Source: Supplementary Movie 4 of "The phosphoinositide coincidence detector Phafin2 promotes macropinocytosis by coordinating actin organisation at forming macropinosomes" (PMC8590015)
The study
The authors use live imaging of cultured human cells to ask where Phafin2, a protein with a PH and a FYVE domain, goes during macropinocytosis (uptake of fluid into large vesicles formed from membrane ruffles), and what it does there.

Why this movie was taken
It is part of a mutational analysis of Phafin2's domains. Wild-type Phafin2 (green, probably a GFP fusion) and Phafin2 R176A (red; tag not stated), a point mutant made to abolish lipid binding by the FYVE domain, are filmed in the same cell. The cells are most likely hTERT-RPE1, the paper's default line, normally stimulated with HGF just before imaging; neither is stated for this movie. Left: merged image. Right: green channel alone (top) and red channel alone (bottom), apparently of part of the same field. Images are deconvolved, one every 5 s; the printed clock runs from 0 to 270 s. No scale bar is visible.

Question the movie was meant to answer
How does the distribution of the FYVE-domain mutant compare with that of wild-type Phafin2 over time in the same cell?

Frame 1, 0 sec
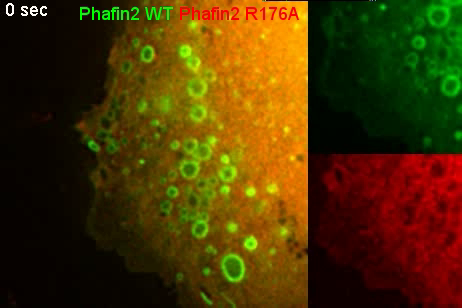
Macropinosomes form when actin-driven ruffles at the cell margin fold over and seal, trapping fluid in vesicles that move inward and mature into endosomes. Their identity is set partly by membrane phosphoinositides. From other work, VPS34 makes PtdIns3P on early endosomes and FYVE domains bind it, while Phafin2's PH domain gives it a second lipid contact and has been linked to an earlier, brief visit to newly formed macropinosomes. R176A should disable the FYVE contact, so filming it beside wild type in one cell asks which membranes, and which stages, need PtdIns3P binding.

The cell already holds many vesicles in its thin periphery. Wild-type Phafin2 coats their limiting membranes, forming crisp rings on large vesicles and spots on smaller ones, above a cytosolic pool; these are probably PtdIns3P-positive macropinosomes and endosomes. The mutant is mostly diffuse, stronger toward the interior, probably because the cell is thicker there, and vesicle lumens appear as dark holes without clear mutant rims. Close to the margin, several vesicles carry little wild-type protein, and one dark lumen is bordered by slightly raised mutant signal. These may be newly formed macropinosomes, but folded, cytosol-rich ruffles could look the same, and one frame cannot give their age.

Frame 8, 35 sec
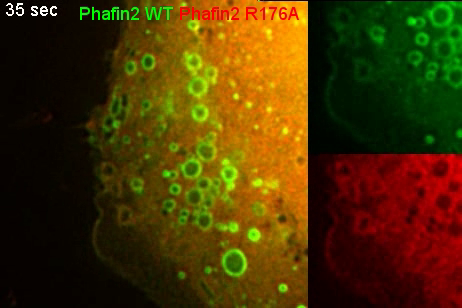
The cell margin is ruffling, and one ruffle appears to be rounding up into a new macropinosome. Just inside the margin, a curved fold seen in the first 20 s becomes a small, ragged ring around a dark lumen by about 30 s, while the marginal lumen noted earlier also rounds up. Both borders stand out about as much in R176A as in wild type, and so does the cell edge as it thickens from about 25 s. Borders shared in this way most simply show folded, cytosol-rich membrane; weak binding that does not need the FYVE domain cannot be excluded, and sealing cannot be seen.

Wild-type Phafin2 already shows that its stronger coats can be brief. Further along the periphery, an elongated vesicle is outlined most strongly at 10–15 s and has almost lost its coat by 35 s, although its lumen persists as a dark slit in R176A. Beside it, a thin, branched wild-type thread, probably a membrane tubule, is clear until about 20 s and then fades. Deeper vesicles keep bright wild-type rims and remain dark holes in the mutant signal.

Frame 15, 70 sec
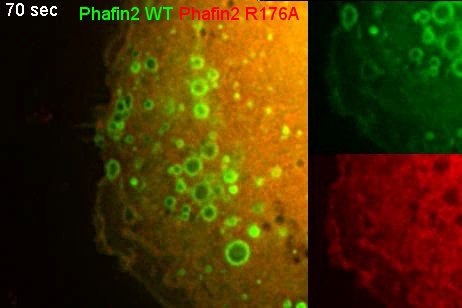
The older of the two marginal vesicles abruptly gains a wild-type Phafin2 coat that the mutant does not make. Its border was faint in both proteins until about 55 s; by 60 s wild type forms a crisp ring about three times as bright as the nearby cytosol, already slightly weaker at 70 s, while R176A leaves mainly a streak beside the cell edge. In other work, Phafin2 visits macropinosomes twice, just after they separate from the plasma membrane and again when they mature (PMC8325962), and the first visit needs PtdIns3P binding by the FYVE domain together with PtdIns4P binding by the PH domain (PMC10178739). The still irregular, near-marginal vesicle fits the first visit. VPS34 need not supply that lipid: in a companion movie with VPS34 inhibited, new vesicles still gain such a coat.

The younger ring, further along the margin, lags behind. Its shared border is clearest around 40 s and weakens by 50–60 s, and its angular lumen still carries only weak wild type at 70 s. The margin ruffles again from 50 s, and a new inner fold carries both proteins by 70 s, as expected of a cytosol-rich fold. A straight wild-type thread, probably another tubule, appears in the lower periphery at 40–50 s and is almost gone by 55 s.

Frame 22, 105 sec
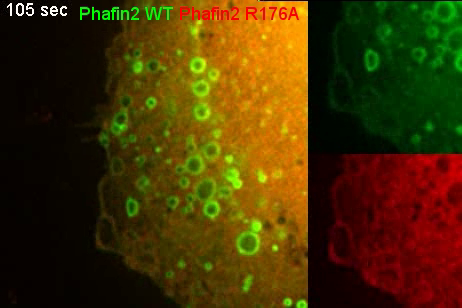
The younger macropinosome now gains its own wild-type Phafin2 coat as the older one loses its coat. The younger vesicle's weak border strengthens from 75–80 s, is a bright ring by 90 s and peaks at about 100 s, roughly three times the nearby cytosol; R176A shows only a dark lumen with no comparable rim. Its lumen is angular, as if still pressed by the surrounding cortex. This fits the first visit of Phafin2 to a newly sealed macropinosome, which needs FYVE–lipid binding; the lipid and the sealing are not shown.

The older vesicle's ring fades from about 75 s and is faint by 90 s, after a bright coat of only about 20 s. Its lumen stays visible in R176A, so the vesicle itself has not left, and loss of the coat is more likely than loss of focus.

Meanwhile the margin keeps ruffling, and by 100–105 s a fold closes in outline around a large lumen, bordered by clear mutant and weaker wild type. A cytosol-rich fold would look like this, and sealing is not visible. In the lower periphery another thin wild-type thread is seen at 80–95 s and shortens into a compact body by 100–105 s, probably a retracting tubule.

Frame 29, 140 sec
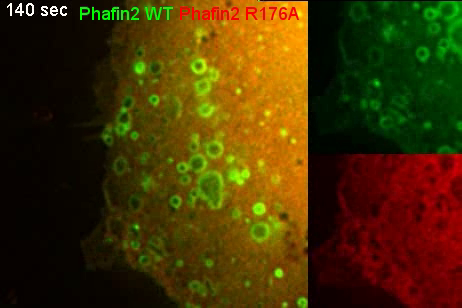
Both young macropinosomes have now carried only a brief, bright wild-type Phafin2 coat. The younger one's ring dims from about 115 s and is faint by 125 s, after about 35 s of strong signal, while its lumen remains and becomes rounder. R176A never matched either coat, so this early visit needs FYVE–lipid binding; in a companion movie of a PH-domain mutant the early coat is missing too, so both domains seem to be required. From about 125 s the older vesicle regains a weak wild-type rim, perhaps the start of a second visit.

The large marginal fold shows the difference between a fold and a coat. Its border, present in both proteins, becomes irregular and breaks up by 140 s without a bright wild-type ring, as a thin lamella spreads beyond it. Behind it, small wild-type spots and rings appear from 130 s without clear mutant counterparts, perhaps smaller macropinosomes from the collapsing fold.

Deeper in, two touching coated vesicles become one elongated vesicle between 135 and 140 s, probably by fusion, consistent with an endosomal identity.

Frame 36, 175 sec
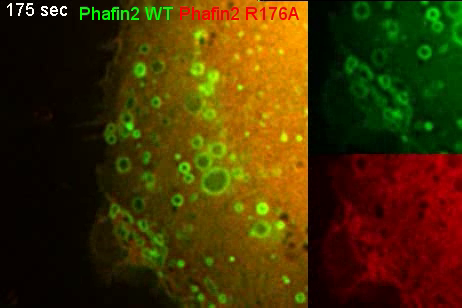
The collapsed ruffle has become a burst of small vesicles, probably new macropinosomes. Behind the former fold, wild-type Phafin2 outlines a few rings at 145 s and a crowded row of round and elongated lumens by 175 s. Some outlines may still be open folds, since sealing cannot be seen.

One vesicle in this cluster flares with wild-type Phafin2 at about 150 s, is compact by 160 s and loses its prominence by 170 s. This supports a visit lasting only tens of seconds, although the vesicle could have shrunk or moved out of focus. R176A forms a diffuse mesh and a brighter patch between lumens, probably cytosol, without a comparable ring, so the flare probably needs FYVE–lipid binding.

The older macropinosome is now clearly in a second phase. Its wild-type rim, weak at 125–145 s, has grown steadily and is distinct by 175 s around a rounder lumen; the younger one begins to follow, with a weaker rim from about 160 s. Slow return after a gap fits the maturing, endosome-like stage, where in other work Phafin2 depends on PtdIns3P made by VPS34 (PMC8325962). R176A has no rim on either vesicle. Deeper in, the fused vesicle has rounded up, and a new rounded lamella spreads from the margin after about 160 s.

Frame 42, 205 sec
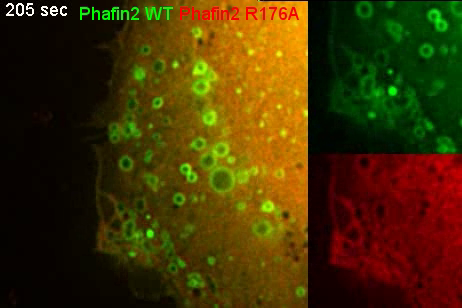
The margin has started another round of ruffling, and just behind it a further vesicle flares with wild-type Phafin2. Within the earlier cluster, an oval ring brightens at 190–195 s and gives way to a compact, intense spot at 200–205 s; the ring may have shrunk sharply, or another small vesicle may have moved into its place. R176A shows no matching spot, again suggesting that this abrupt recruitment needs the FYVE–lipid contact, probably together with PH-domain binding.

Further along the margin an elongated vesicle gives a clearer case of coat loss: wild type outlines it brightly at 180–190 s and is faint by 200–205 s, while the lumen persists as a dark slit in R176A. Many rings from the burst also dim or lose definition, although reshaping shifts their focus too. In contrast, the older macropinosome's second rim keeps strengthening, and deeper vesicles retain theirs.

The mutant outlines the ruffles most clearly: ridges enclose a triangular space by 185–195 s, then smaller lumens by 205 s, while a narrow rim advances along the margin. Wild type follows these folds weakly, favouring cytosol-rich walls over specific mutant binding.

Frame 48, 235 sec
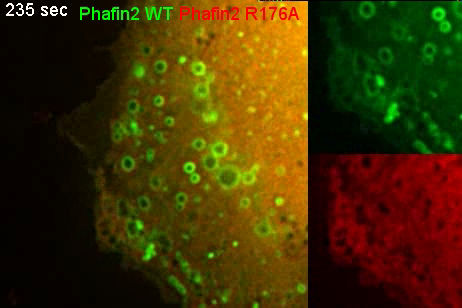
The latest ruffles collapse and leave another crop of small vesicles, several of which recruit wild-type Phafin2 in turn. The ridges lose their outline by about 215–220 s and become a marginal mesh around several small dark lumens by 225–235 s. R176A fills the walls of this mesh while wild type stays weak there. These may be newly sealed macropinosomes not yet coated, or open pockets between cytosol-rich folds.

Just inward, the flare seen at 200–205 s is still bright at 210 s but lost by 215 s, so its coat ended abruptly or its vesicle left the focal plane. A nearby cluster is bright from 215–220 s and stays so to 235 s, and another spot flares beside the oval lumen at 230 s. Elongated wild-type structures also appear along the margin, perhaps flattened or tubular vesicles. R176A matches none of these, further supporting FYVE-dependent recruitment. Elsewhere, a thin, pointed lamella advances from about 220 s, while most deeper vesicles keep their wild-type rims.

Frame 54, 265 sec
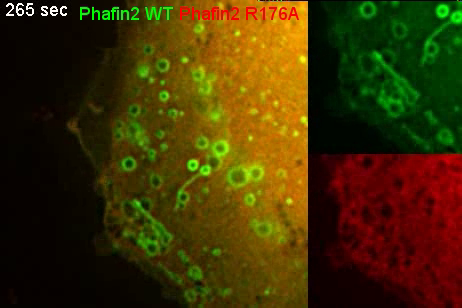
Wild-type Phafin2 now redistributes from compact spots onto a wider set of membranes. Near the margin, the cluster seen since 215–220 s and the spot beside the oval lumen stay bright to about 255 s, then give way by 260 s to small rings and thin lines, which are long and nearly parallel by 265 s. Part of this pattern is the rim of a flattened vesicle: its elongated dark lumen was already visible beside the cluster in R176A at 245–255 s, with little wild-type coat, and is outlined by wild type from 260 s. The part running outward from a bright head, with no lumen beneath it, fits a tubule better. The short elongated structures along the margin dim, and a rounder ring stands out there.

Deeper in, a tubule is faint at 260 s and bright at 265 s, running between two coated vesicles. Such rapid extension suggests motor pulling along microtubules; in other work, Phafin2 recruits the motor adaptor JIP4 to tubulating macropinosomes (PMC8325962). Neither is shown here.

R176A marks no clear matching ring or tubule, so stable coats, flares and tubule labelling all seem to need FYVE–lipid binding. The older macropinosome's second rim is now as bright as its first coat. Meanwhile, the pointed lamella's tip pulls back as its rim thickens with both proteins, probably a cytosol-rich fold.

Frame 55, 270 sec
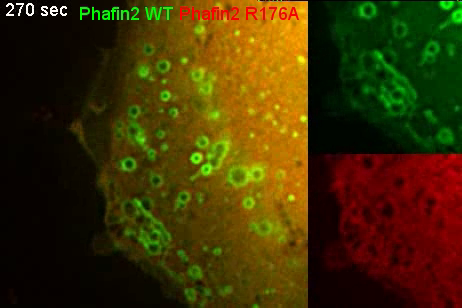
The deeper tubule proves very short-lived. Its long thread, faint at 260 s and complete at 265 s, is now a stub on the upper vesicle, while the lower vesicle stays in place with a short tail on its far side, already present at 265 s. The tubule may have snapped, released a carrier or recoiled once pulling stopped. The two vesicles may have only touched or overlapped along its path, so a true link between them is unproven.

Beside it, a bright wild-type ring and its dimmer neighbour become one elongated, uneven outline with a weaker rim. This is probably early fusion, with the coat spreading over shared membrane, though tight overlap could look similar. Near the margin, the paired wild-type lines persist but bow outward, fitting the rim of a flattened vesicle with a tubule running from it.

R176A still shows dark lumens within a cytosolic mesh. Over the whole movie, every clear Phafin2 coat, brief or lasting, appears to need FYVE–lipid binding. The mutant's only raised signal is in ruffles and folds, where wild type is raised no more, so cytosol is the simplest source, in line with other work finding that R176A loses membrane association altogether (PMC10178739).

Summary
Actin-driven ruffles trap fluid in macropinosomes, whose membrane lipids then change as they mature. In other work, Phafin2 visits macropinosomes twice (PMC8325962): briefly just after sealing, needing PtdIns3P binding by its FYVE domain and PtdIns4P binding by its PH domain, and again at the early endosomal stage (PMC10178739), when VPS34 makes the PtdIns3P. Throughout 0–270 s, wild-type Phafin2 coats many deeper vesicles, probably maturing macropinosomes and endosomes, while R176A stays diffuse. Two marginal vesicles can be followed through the whole sequence. Each gains a bright wild-type ring, one at 60 s and the other by 90 s, loses it after about 20 and 35 s, and later regains a rim slowly, from about 125 s and 160 s. A marginal fold breaks up by 140 s, leaving a crowded row of wild-type-outlined vesicles by 175 s, and renewed ruffling brings further brief flares at 200–235 s. Short-lived wild-type threads, probably tubules, appear several times, and deeper vesicles show apparent fusion. Sealing and lipid turnover were not directly visible.

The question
Wild type concentrates on vesicle membranes in two phases, a brief coat near the margin and a longer-lasting rim later; R176A joins neither. The separate channels show this best at 60–70 and 90–110 s for the first coat and from 175 s for the second, when lumens are dark holes in the mutant without a matching rim. R176A is raised only in ruffles and folds, where wild type is raised no more, so cytosol-rich folds are the simplest reading. The movie therefore indicates that strong recruitment in both phases needs FYVE–lipid binding. Companion movies separate the phases: a PH-domain mutant misses the first coat but joins the second, and VPS34 inhibition spares the first coat. A very weak PH-dependent contact could still be hidden by the diffuse mutant signal, and no lipid or cytosolic control is shown here.

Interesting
1. The two marginal macropinosomes lose their first coat and are almost bare for some 30–45 s before a rim returns. One membrane may lose one lipid combination before gaining the next. I am confident of the two coats, since each lumen is visible throughout, but not of the lipids. Volumetric tracking with PtdIns3P and PtdIns4P probes, with VPS34 inhibition during the gap, would test this.

2. One collapsing ruffle appears to give several small vesicles that acquire coats close together in time (145–175 s). Sealing of one ruffle may split into many pockets and trigger local recruitment. I am moderately sure of the clustering, less of sealing. Fast lattice light-sheet imaging with actin, membrane and pulsed fluid markers could test it.

3. Thin wild-type threads come and go within about 10–25 s, in the lower periphery at 0–25, 40–50 and 80–95 s and deeper in at 260–265 s, where the thread is a stub by 270 s. They could be motor-pulled recycling tubules that break or recoil. I am fairly sure that they are brief tubules, but not of the cause. Faster imaging with JIP4, microtubules and cargo, plus microtubule disruption, would test this.

